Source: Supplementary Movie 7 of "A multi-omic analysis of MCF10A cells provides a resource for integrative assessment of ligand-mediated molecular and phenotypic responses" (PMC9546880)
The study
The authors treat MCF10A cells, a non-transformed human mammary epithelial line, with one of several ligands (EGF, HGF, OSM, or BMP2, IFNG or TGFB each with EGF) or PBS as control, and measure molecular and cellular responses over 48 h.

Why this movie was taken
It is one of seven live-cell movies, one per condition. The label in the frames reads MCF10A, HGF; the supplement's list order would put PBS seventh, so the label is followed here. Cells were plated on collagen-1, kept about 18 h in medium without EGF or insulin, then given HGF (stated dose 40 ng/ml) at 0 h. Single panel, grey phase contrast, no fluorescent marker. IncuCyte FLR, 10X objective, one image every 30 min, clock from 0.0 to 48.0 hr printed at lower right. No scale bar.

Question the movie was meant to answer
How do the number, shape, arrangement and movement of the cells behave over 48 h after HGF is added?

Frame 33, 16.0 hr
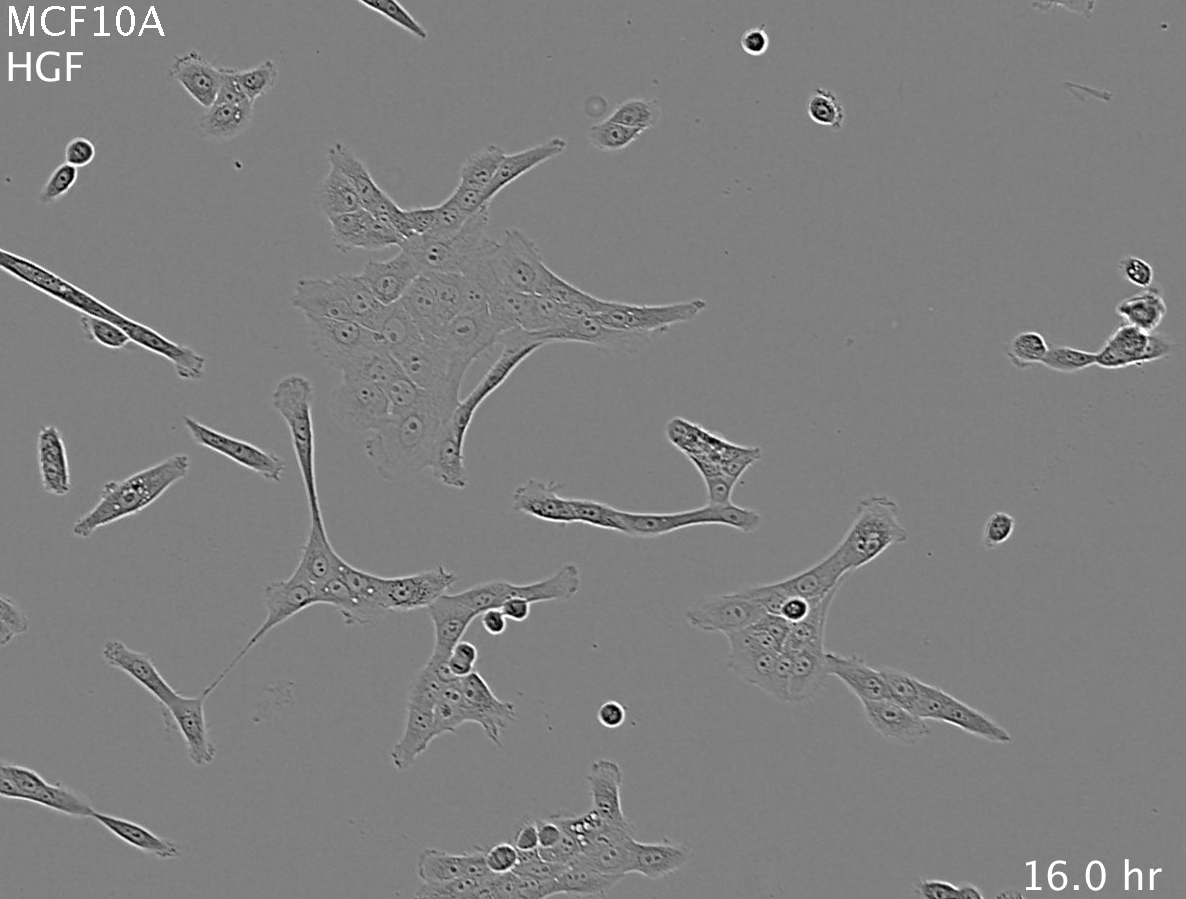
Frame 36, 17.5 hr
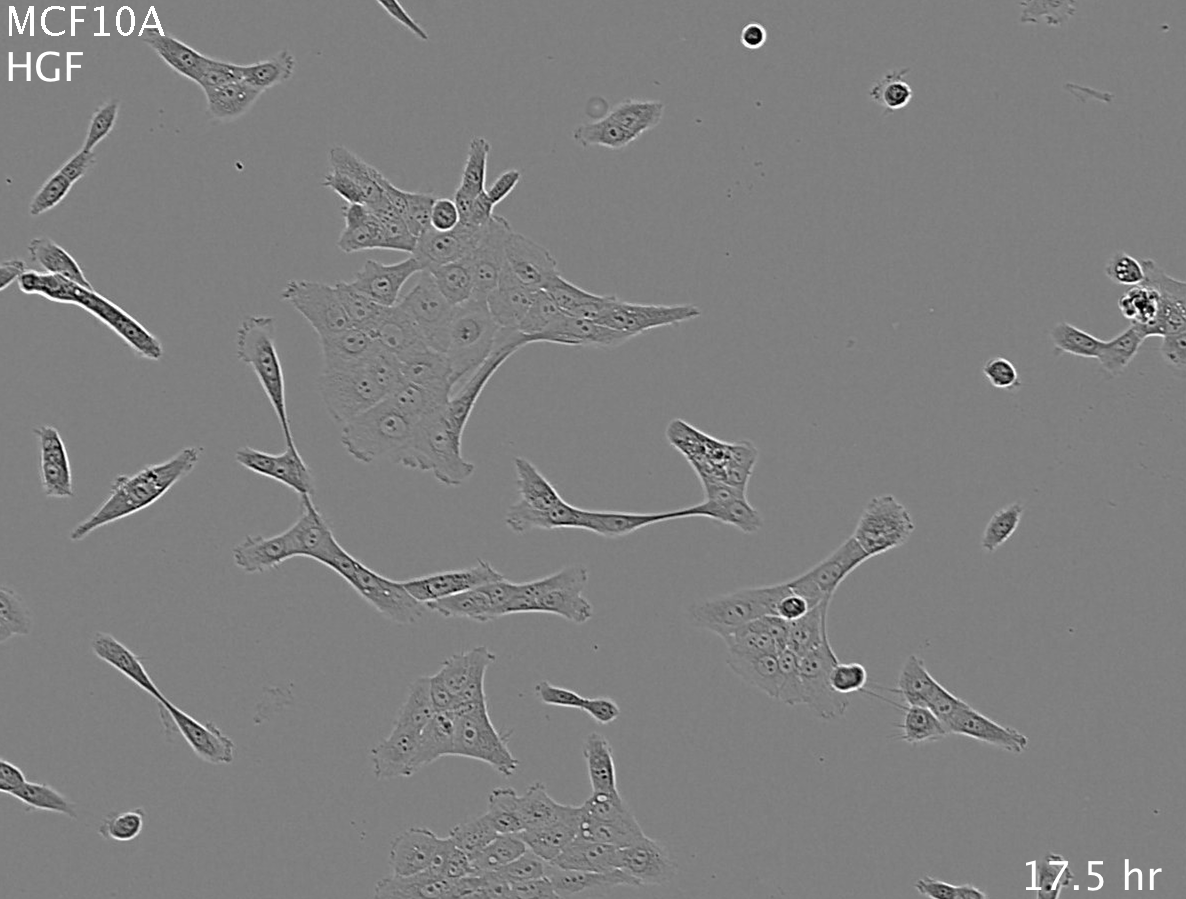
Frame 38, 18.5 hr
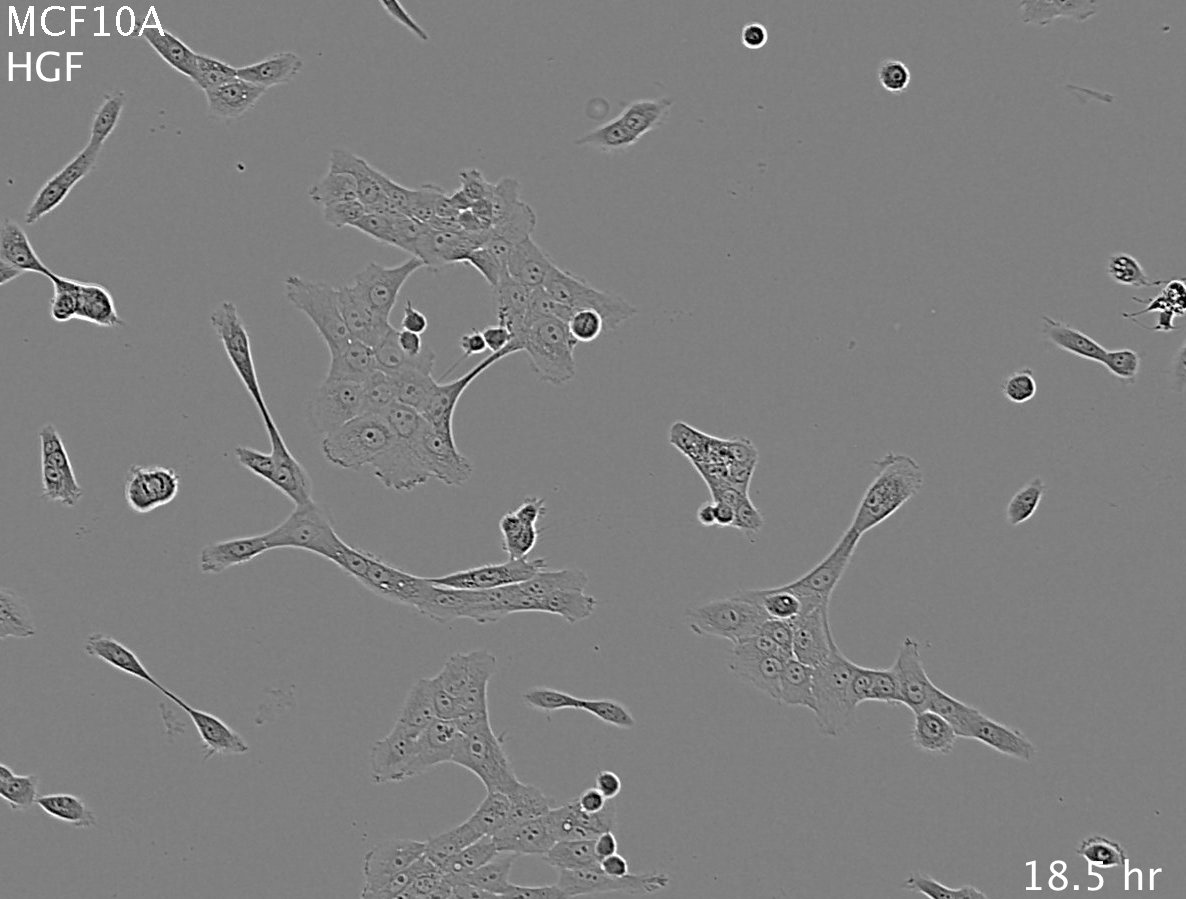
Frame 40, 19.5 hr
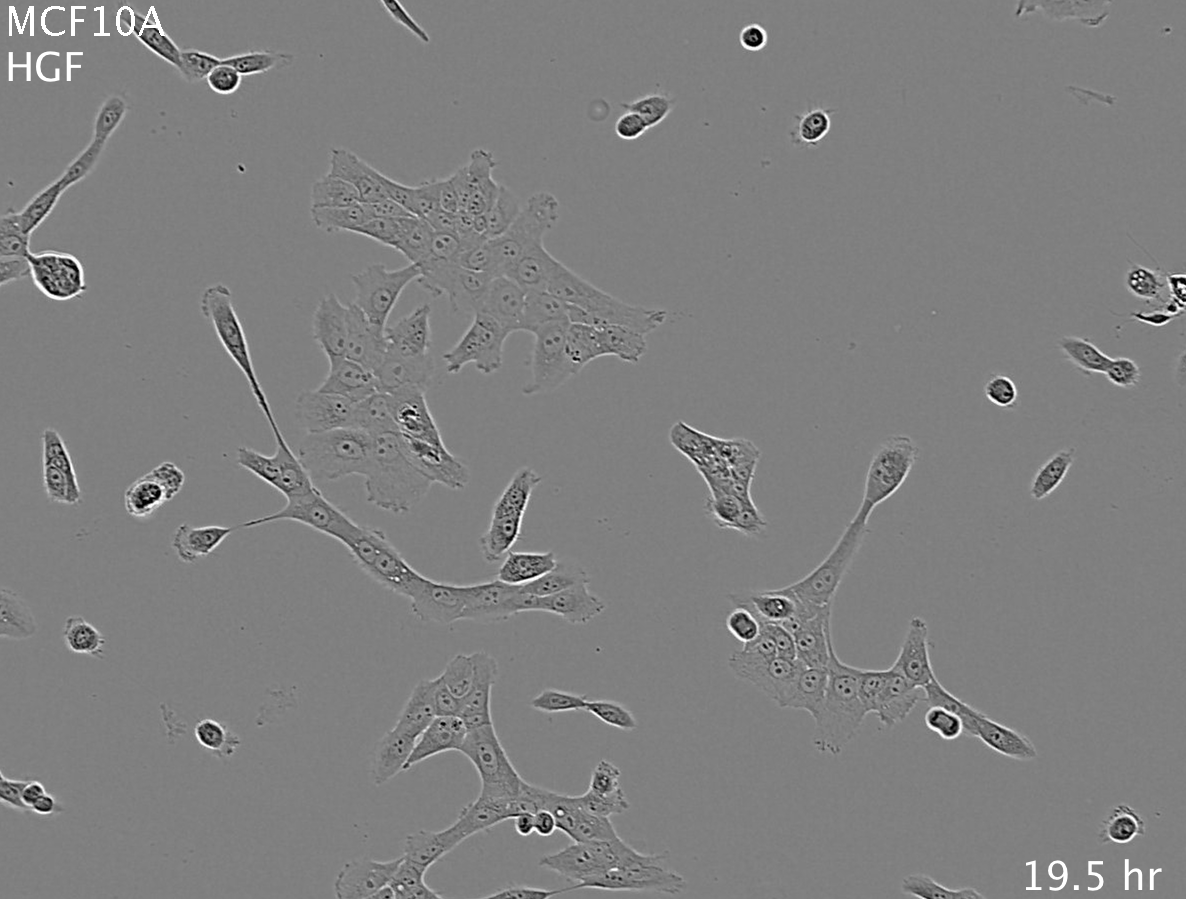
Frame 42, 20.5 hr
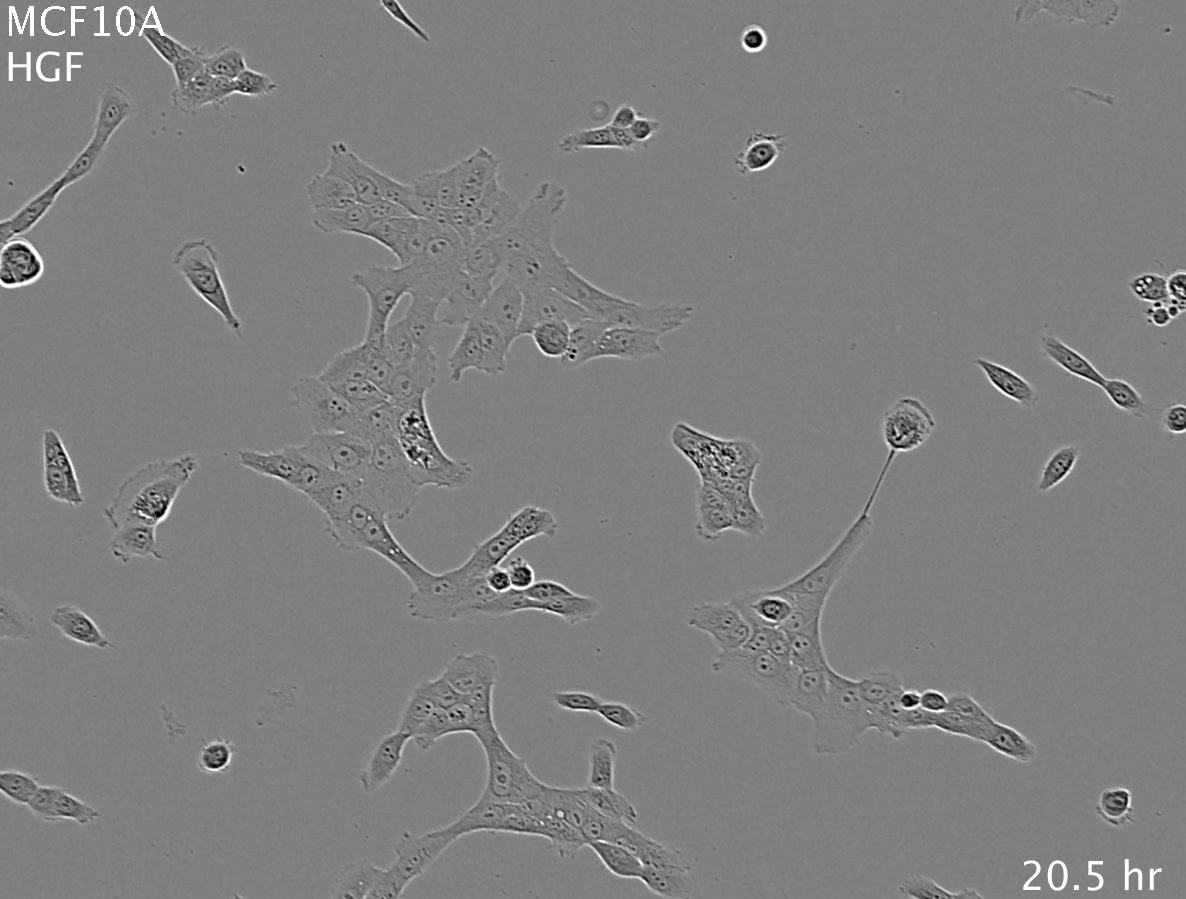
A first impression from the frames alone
Sister pairs appear on gap rims after the tissue is stretched, so tension may trigger mitosis. Seen: the large island opens by 18.0 hr with stretched spanning cells and one rounded cell at the split, and two round sister pairs sit on its rim at 18.5 hr. The bottom cluster's slit opens by 18.0 hr and widens at 19.0 to 19.5 hr, with a new pair on its rim at 19.5 hr. Known: in other epithelia, stretch can push G2 cells into mitosis within about an hour through Piezo1. Inference: causality may partly run opposite to the notes, with stretch prompting waiting G2 cells to divide. Several divisions follow the opening rather than precede it. HGF could supply the G2 pool and the traction.

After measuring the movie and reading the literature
Dividing cells open the gap, not the reverse
In this film of HGF-treated breast epithelial cells, the large hole that opens in an island at 18 h forms as three neighbouring cells pull in to divide, so it is poor evidence that stretching made cells divide; in the second of the two gaps, a slit, the opening does come before its rim cells divide and the cause there is open.

What cannot be settled first: the movie has no tension readout, nuclear marker or perturbation, and its 30 min frames cannot order tearing and nuclear breakdown inside one interval. A test aligned on gap openings did not separate the readings.

The first reader saw sister pairs on the rims of two new gaps and proposed that stretch pushed waiting cells into mitosis. Both pictures are as described. In the larger one the order is not.

At 17.5 h the island is whole apart from narrow clefts. At 18.0 h gaps flank two spindle-shaped spanning cells and a round cell; at 18.5 h a large hole is present with two sister pairs on its rim. The two spanning cells are themselves the mothers of those pairs. In the first frame with the large gap they have lost nuclear outline and nucleoli (clear by eye; by contrast, strong in one and weak in the other), and the round cell has a metaphase plate: 3 of 3 cells at the tear were in or entering mitosis. Their rough combined footprint (6066 px) exceeds the hole (4538 px), which shrinks to 429 px in two hours as daughters spread. I infer that mitotic retraction opened it. Clefts beside two of these cells, one up to 2.5 h earlier, speak for some prior pull.

Across 35 divisions in sheets, free space nearby rose from -0.5 h to division in 29 and fell in 1; between -2 and -1 h it rose in 5 of 33, the same rate as control points. BMP2+EGF (13 events) and EGF (22) show the same order. Rounding itself bares substrate, so the lack of an earlier rise is the stronger point; in 3 of 35 the space kept growing.

The bottom slit differs. It opens at 18.0 h without visible mitosis; a rim cell, elongated with an intact nucleus at 19.0 h, has divided by 19.5 h and another by 21.0 h. The reader's order holds here, but two divisions in a busy period (10, 9, 8, 8 pairs per 4 h from 16 h) do not show cause. One non-mitotic tear in BMP2+EGF had no visible rim division by frame 45.

The source paper marks mitoses only on migration tracks (Figs 1 and 2, supplement). Retraction and respreading are established in MCF10A, mitotic leaks in MDCK, stretch-driven mitotic entry in dense MDCK. What is left is one unusually large case of a known effect. Faster imaging with a nuclear-envelope marker would order the tear; Piezo1 block would test the slit.

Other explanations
1. Stretch pushes G2 cells into mitosis (first reader). For: the slit opens at frame 37 and 2 rim cells divide 1.5 and 3 h later, one of them elongated with intact nucleus at frame 39; clefts beside two island cells before they divided; 5 of 33 HGF divisions had a rise in free space from -2 to -1 h, though control points match that rate. Against: island cells were already in or entering mitosis when the large gap first appears; published lag is about 1 h of stretch or 1-2 h after wound release, in dense and not low-density MDCK, against at most 0.5 h here from the intact sheet. Probability 0.08 island, 0.2 slit. Needed and not possible here: G2 reporter, Piezo1 block, controlled stretch.
2. HGF traction tears the island, divisions coincide. For: outward arms, early clefts, a tear without rim division in BMP2+EGF. Against: the hole sits where the three mitotic cells were and closes as daughters spread. 0.07 as sole cause in the island; the likely cause of the slit, untested.
3. A wave of division after growth factor addition: pairs per 4 h are 3, 0, 4, 3, 10, 9, 8, 8, 6, 3, 5, 0. Explains the timing field-wide, isolated cells included; compatible with the best explanation.
4. Frame or focus artefact: rejected.

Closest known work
Nearest: PMC7614879 (opened), MCF10A cells round with retraction fibres and daughters respread into the mother footprint. Same line and same shape change; it studies Ras and division orientation, and the passages read show no island-scale hole.
PMC11744050 (opened): mitosis in MDCK sheets gives leaks between dividing cells and neighbours. Same kind of event, but small leaks in confluent sheets.
PMC4696517 (opened): mitotic rounding force of MDCK against pillars. Same driver, different setting.
PMC7617330 (opened): stretch or wound release sends G2 cells into mitosis within 1-2 h in dense MDCK, citing Gudipaty 2017 for Piezo1 (original not found in search). This is the reader's idea, tested there; order and density do not fit the island.
PMC13469578 (opened): spontaneous holes in MDCK, division not required. Relevant to the slit.
Left as new: only that three near-simultaneous neighbouring divisions can transiently open a multi-cell hole in an HGF-treated MCF10A island (1 case).

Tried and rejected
A halo-threshold round-cell counter missed most pairs; replaced by a ring-template detector that finds every pair named in the finding, then eye-vetted, unblinded. It misses some divisions, such as that of the frame-37 metaphase cell, so counts are lower bounds. Bottom-cluster window area unusable because it includes outside background. Gap-opening alignment finds the island gap and the slit (division +0.5 h and +1.5 h) but mostly picks flat cell interiors, and does not separate the readings. Rim-versus-interior division rate not measured: cell totals were not segmented and nearly all island cells lie near an edge.

